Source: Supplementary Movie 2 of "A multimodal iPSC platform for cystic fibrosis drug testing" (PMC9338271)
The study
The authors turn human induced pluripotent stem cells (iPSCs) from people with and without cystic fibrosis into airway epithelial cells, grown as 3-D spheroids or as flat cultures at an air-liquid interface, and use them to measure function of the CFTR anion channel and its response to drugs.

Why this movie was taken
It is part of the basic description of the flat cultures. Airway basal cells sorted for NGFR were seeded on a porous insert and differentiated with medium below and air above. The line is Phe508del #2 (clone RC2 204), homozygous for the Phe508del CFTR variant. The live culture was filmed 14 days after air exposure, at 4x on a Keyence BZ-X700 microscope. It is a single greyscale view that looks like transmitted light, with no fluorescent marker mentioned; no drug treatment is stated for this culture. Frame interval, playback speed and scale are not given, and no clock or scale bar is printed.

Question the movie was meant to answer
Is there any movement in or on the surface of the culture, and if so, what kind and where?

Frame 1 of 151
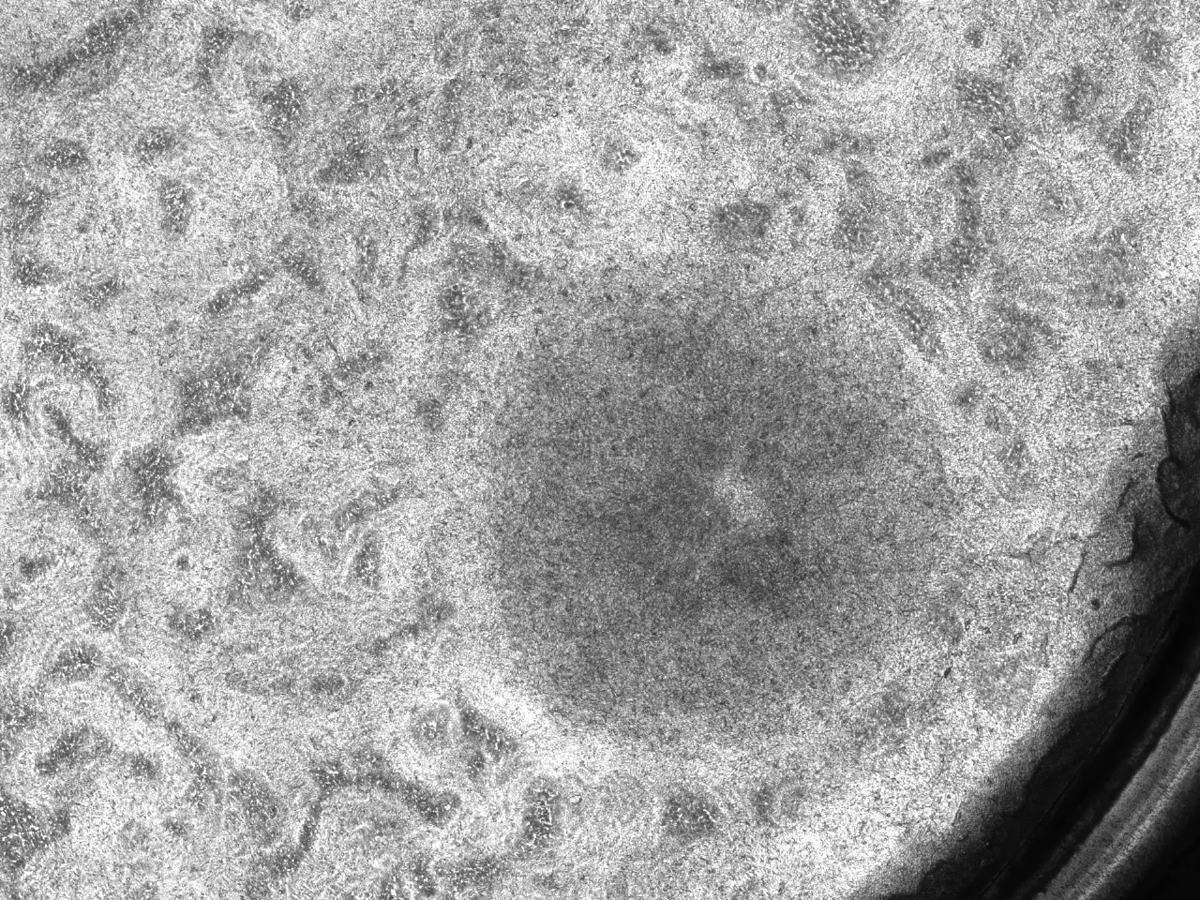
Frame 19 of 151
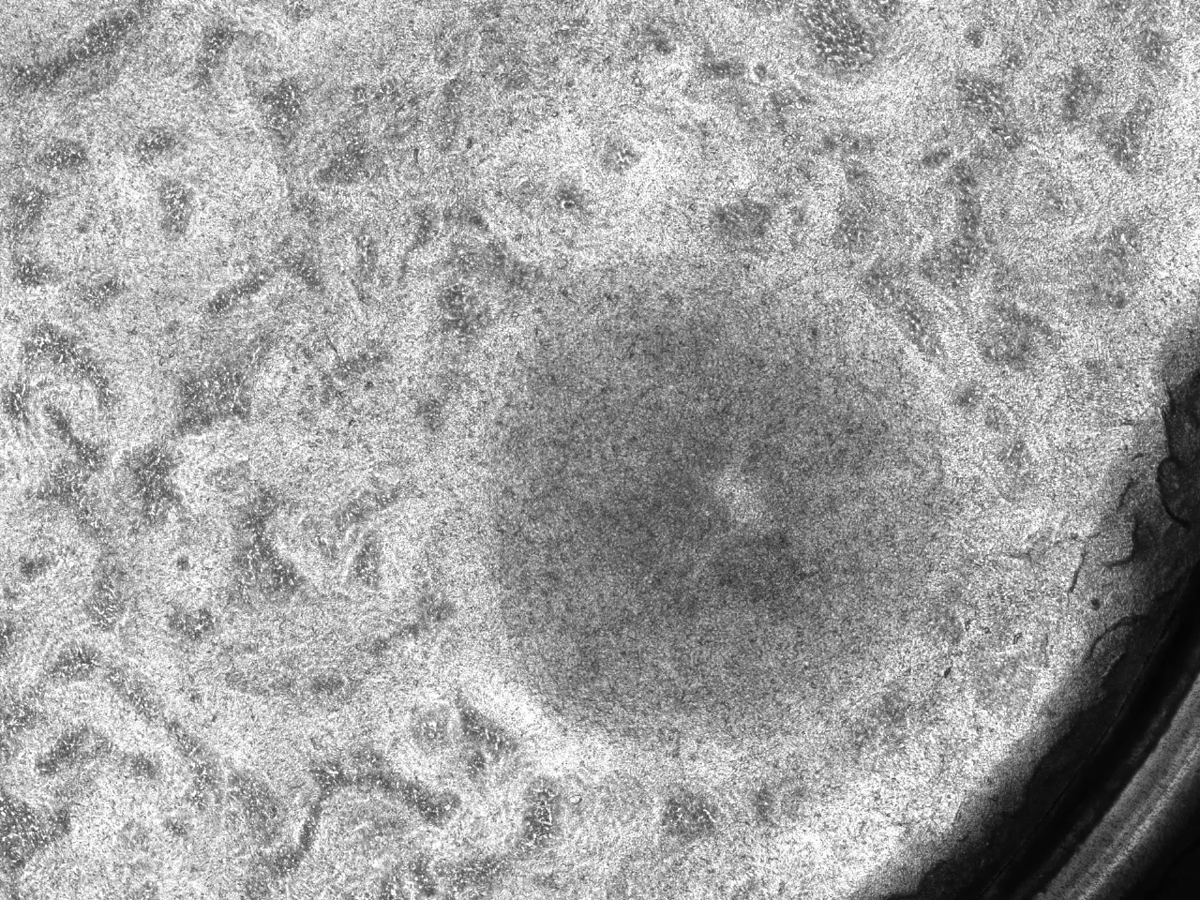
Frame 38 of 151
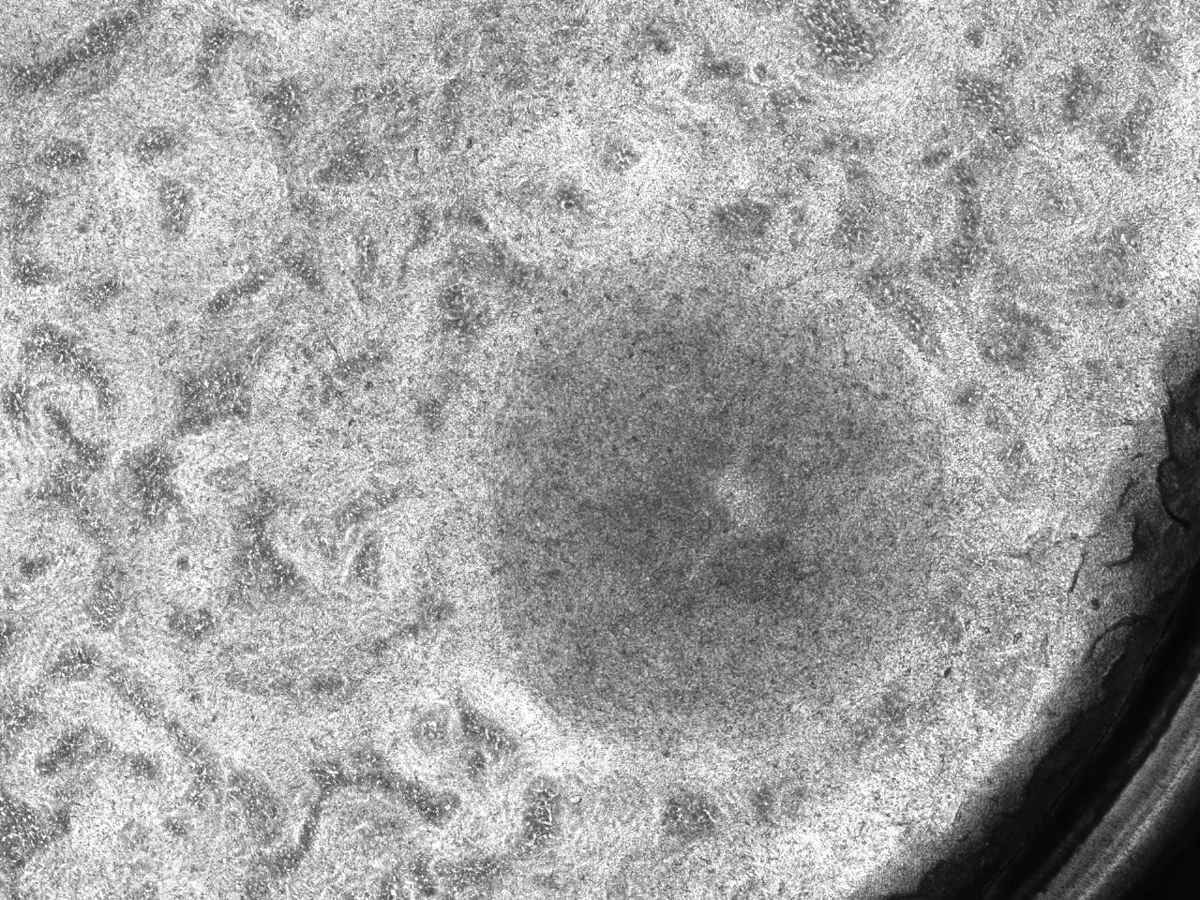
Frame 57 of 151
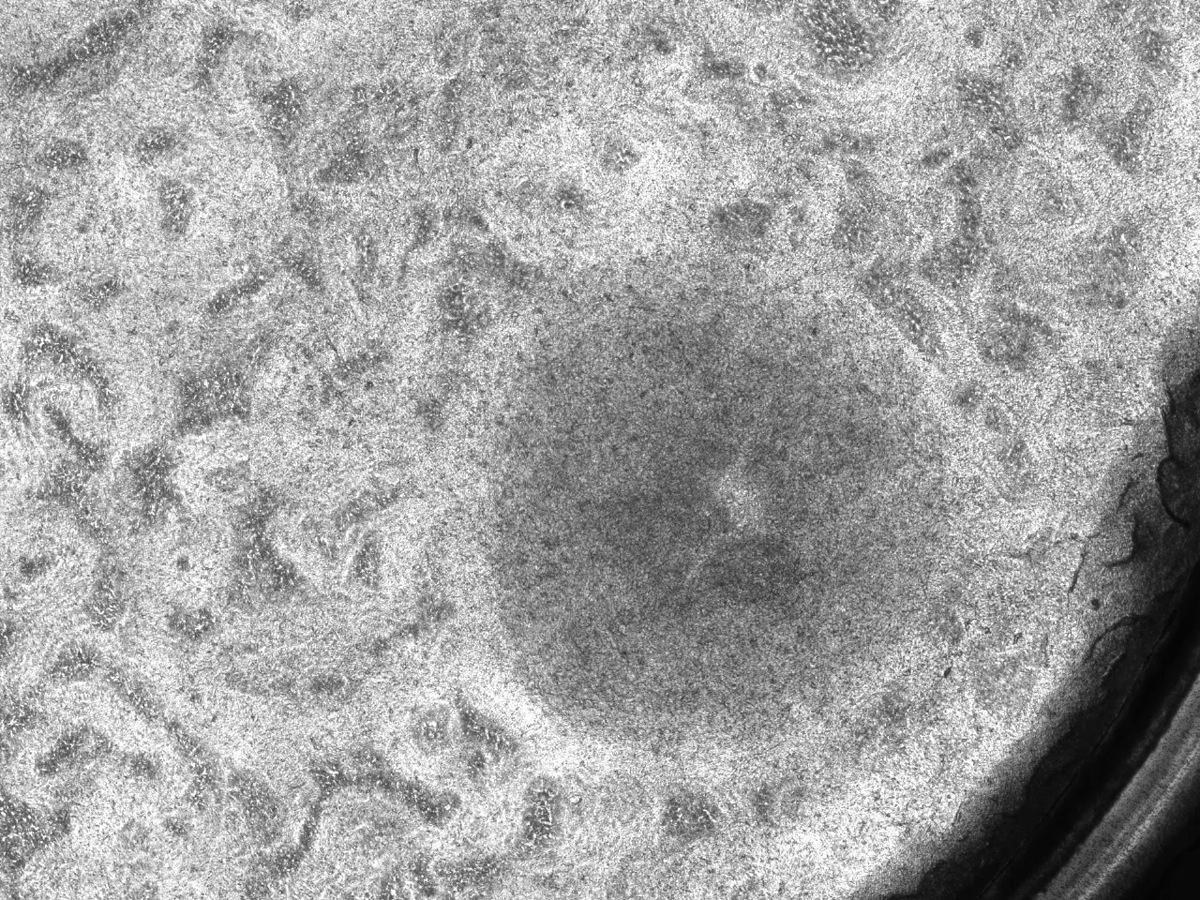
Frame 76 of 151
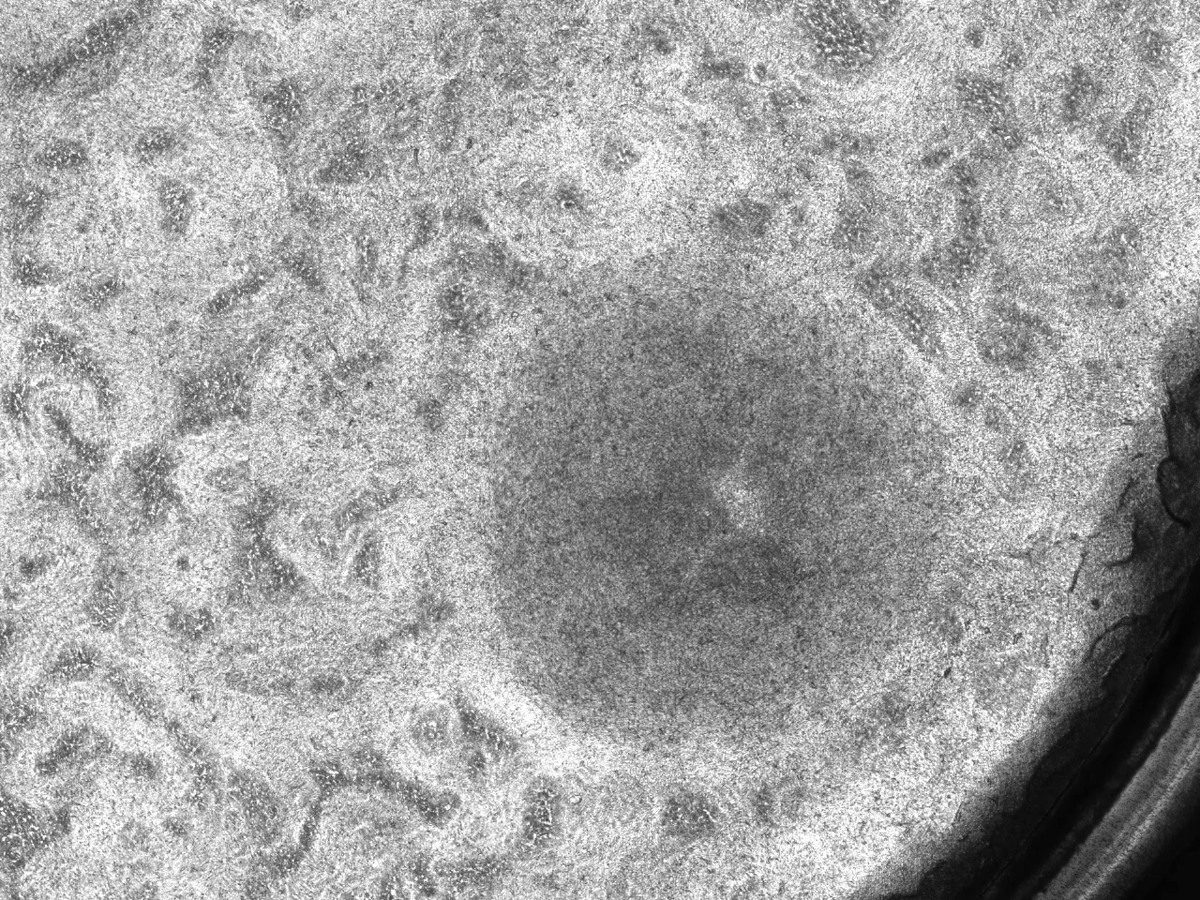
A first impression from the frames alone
Rigid rotation may need only a net torque on a cohesive gel, not circularly ordered cilia. Frames: inner and outer specks turn through nearly the same angle, with no inward or outward drift and a sharp stop at the rim. Established: mucus is a viscoelastic gel, and circular ciliary order has been mapped under swirls in other airway cultures. Inference: a cohesive gel averages the pushes of all cilia under it, so even poorly aligned cilia could turn it if their pushes leave a net torque and something stops it from sliding sideways. The rotation therefore does not by itself show circular planar polarity in this young iPSC-derived sheet. Which holds is the main unresolved mechanism.

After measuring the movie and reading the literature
Rotating mucus disc deforms slightly as it turns
In one movie of a lab-grown airway sheet, a disc of mucus turns almost like a solid plate but is gently squeezed as it goes round inside a fixed, slightly non-round outline; the movie cannot show whether the cilia beneath are arranged in circles.

What cannot be tested comes first: this movie is one unlabelled disc at 4x, so beat direction, basal-body order and flow after washing are unmeasured. The cause of the rotation stays open.

The first reader saw a mucus disc turning rigidly and argued that this needs only a net torque on a cohesive gel, so it does not prove circularly arranged cilia.

The rotation is real, in 1 of 1 testable movies. One zone about 500 px across turns clockwise while its surroundings stay still. Angular speed is close to 0.12 degrees per frame from near the pivot to the rim, with a sharp stop and no net radial drift. Only about 18 degrees of turning is recorded.

It is not strictly rigid. Once the mean rotation is removed, material moves outward in some directions and inward in others. The two- and threefold parts (0.077 and 0.088) lie close to those expected for flow along the zone's fixed, slightly non-round outline (0.076 and 0.105). The deformation recurs in 3 of 3 time blocks and stays fixed in space while the gel turns. Synthetic rigid discs show almost none beyond 50 px from the pivot. The outline match is weaker than the deformation itself: correlation near the rim is 0.75-0.81 at two rim thresholds but 0.53-0.58 at the strictest, with one block preferring a 150-degree offset.

So this is a soft body squeezed by a few per cent as it circulates. A net torque alone on a stiff gel predicts no such pattern; confinement or varying pushes must be added. Squeezing a uniform gel at its rim should make the threefold part fade inward, yet it stays near 0.09 from 75 to 230 px. That suggests patterned forces, or an uneven gel, under the disc. This is inference.

The source paper names the hurricane, its clockwise turn and motile cilia, but I found no speed profile or ciliary map; its supplementary figures were unavailable. In primary bronchial cultures the question is largely answered: Khelloufi et al. reported constant angular velocity, circular beat order beneath, a tangential drive rising with radius, and beads circling after washing. Later work found beats aligning along the flow and modelled a solid limit that spreads local pushes.

Verdict: near-rigid rotation is confirmed and already known; strict rigidity is refuted for this disc. The caution about polarity is sound, and net torque alone is the less likely cause. Beat mapping beneath the disc, and beads after washing, would decide.

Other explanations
1. Perfectly rigid disc. For: R2 0.977. Against: stationary m=2 and m=3 radial motion in 3 of 3 blocks, absent from rigid controls. <5%.
2. Non-square pixels. For: an m=2 term and a 482 x 527 px zone. Against: cannot make m=3, which is as large; a 4:3 frame suggests square pixels (inference). <5% as sole cause.
3. Fixed rim squeezing a uniform gel, drive shape irrelevant. For: flow follows the outline. Against: in a uniform passive sheet m=3 should fade inward (theory, not simulated here), but it is flat from r=75 to 230 px. Uneven thickness could rescue it. 30%.
4. Locally patterned ciliary push along the streamlines. For: deformation persists inward; order and alignment with flow in primary cultures. Against: not imaged; a non-uniform gel fits as well. 45%.
5. Net torque from poorly ordered cilia. For: compatible with near-uniform angular speed. Against: needs confinement too; under the 6 mapped swirls of PMC5799192 order was circular. 25%. Rivals 3-5 overlap.
6. Codec or timing artefact. Against: would not give coherent rotation with the same deformation in 3 of 3 blocks. <2%.

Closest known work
Nearest, PMC5799192 (opened in passages): primary bronchial ALI cultures. Same: discs with constant angular velocity called rigid-like, including local domains in cultures still differentiating; circular beat order, radially rising tangential drive (6 swirls), beads circling after washing. Differs: primary cells; passages read describe no deformation along a non-round outline. Left as new: only that deformation, in one iPSC-derived CF disc.
PMC7242329 (opened in passages): beats align along mucus flow within 24 h and lose order within three days of washing, though stable in mature, regularly washed tissue; model names a solid limit in which local push spreads through the layer, close to the reader's idea. Primary cells, Newtonian.
PMC4975472 (opened in passages): hurricanes roughly linear in radius, localized ones routine; axisymmetric by assumption.
PMC12779159 (opened in passages): simulated swirls from cilia clusters, Newtonian.
PMC12538740 (opened in passages): CF iPSC ALI; beat frequency only; no rotating disc in passages read.

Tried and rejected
- Whether the outline itself turns: best at 0 deg (r=0.80) but 0.72 at 12 deg, too weak alone; replaced by the radial-flow test.
- Short-lag block tracking reads low (0.113 vs 0.120); long-lag rotation-compensated tracking used.
- Outline match at a strict rim threshold: only moderate, and ambiguous in places; claim narrowed.
- Early-to-late slowing: not trusted; 2.03 then 0.59 deg per 10 frames near 90-110, where frames repeat.
- Faster core at r<50 px: 0.131-0.135 vs control 0.123-0.125, but few blocks near a static bright patch; not claimed.
- A check returned no output and was redone.

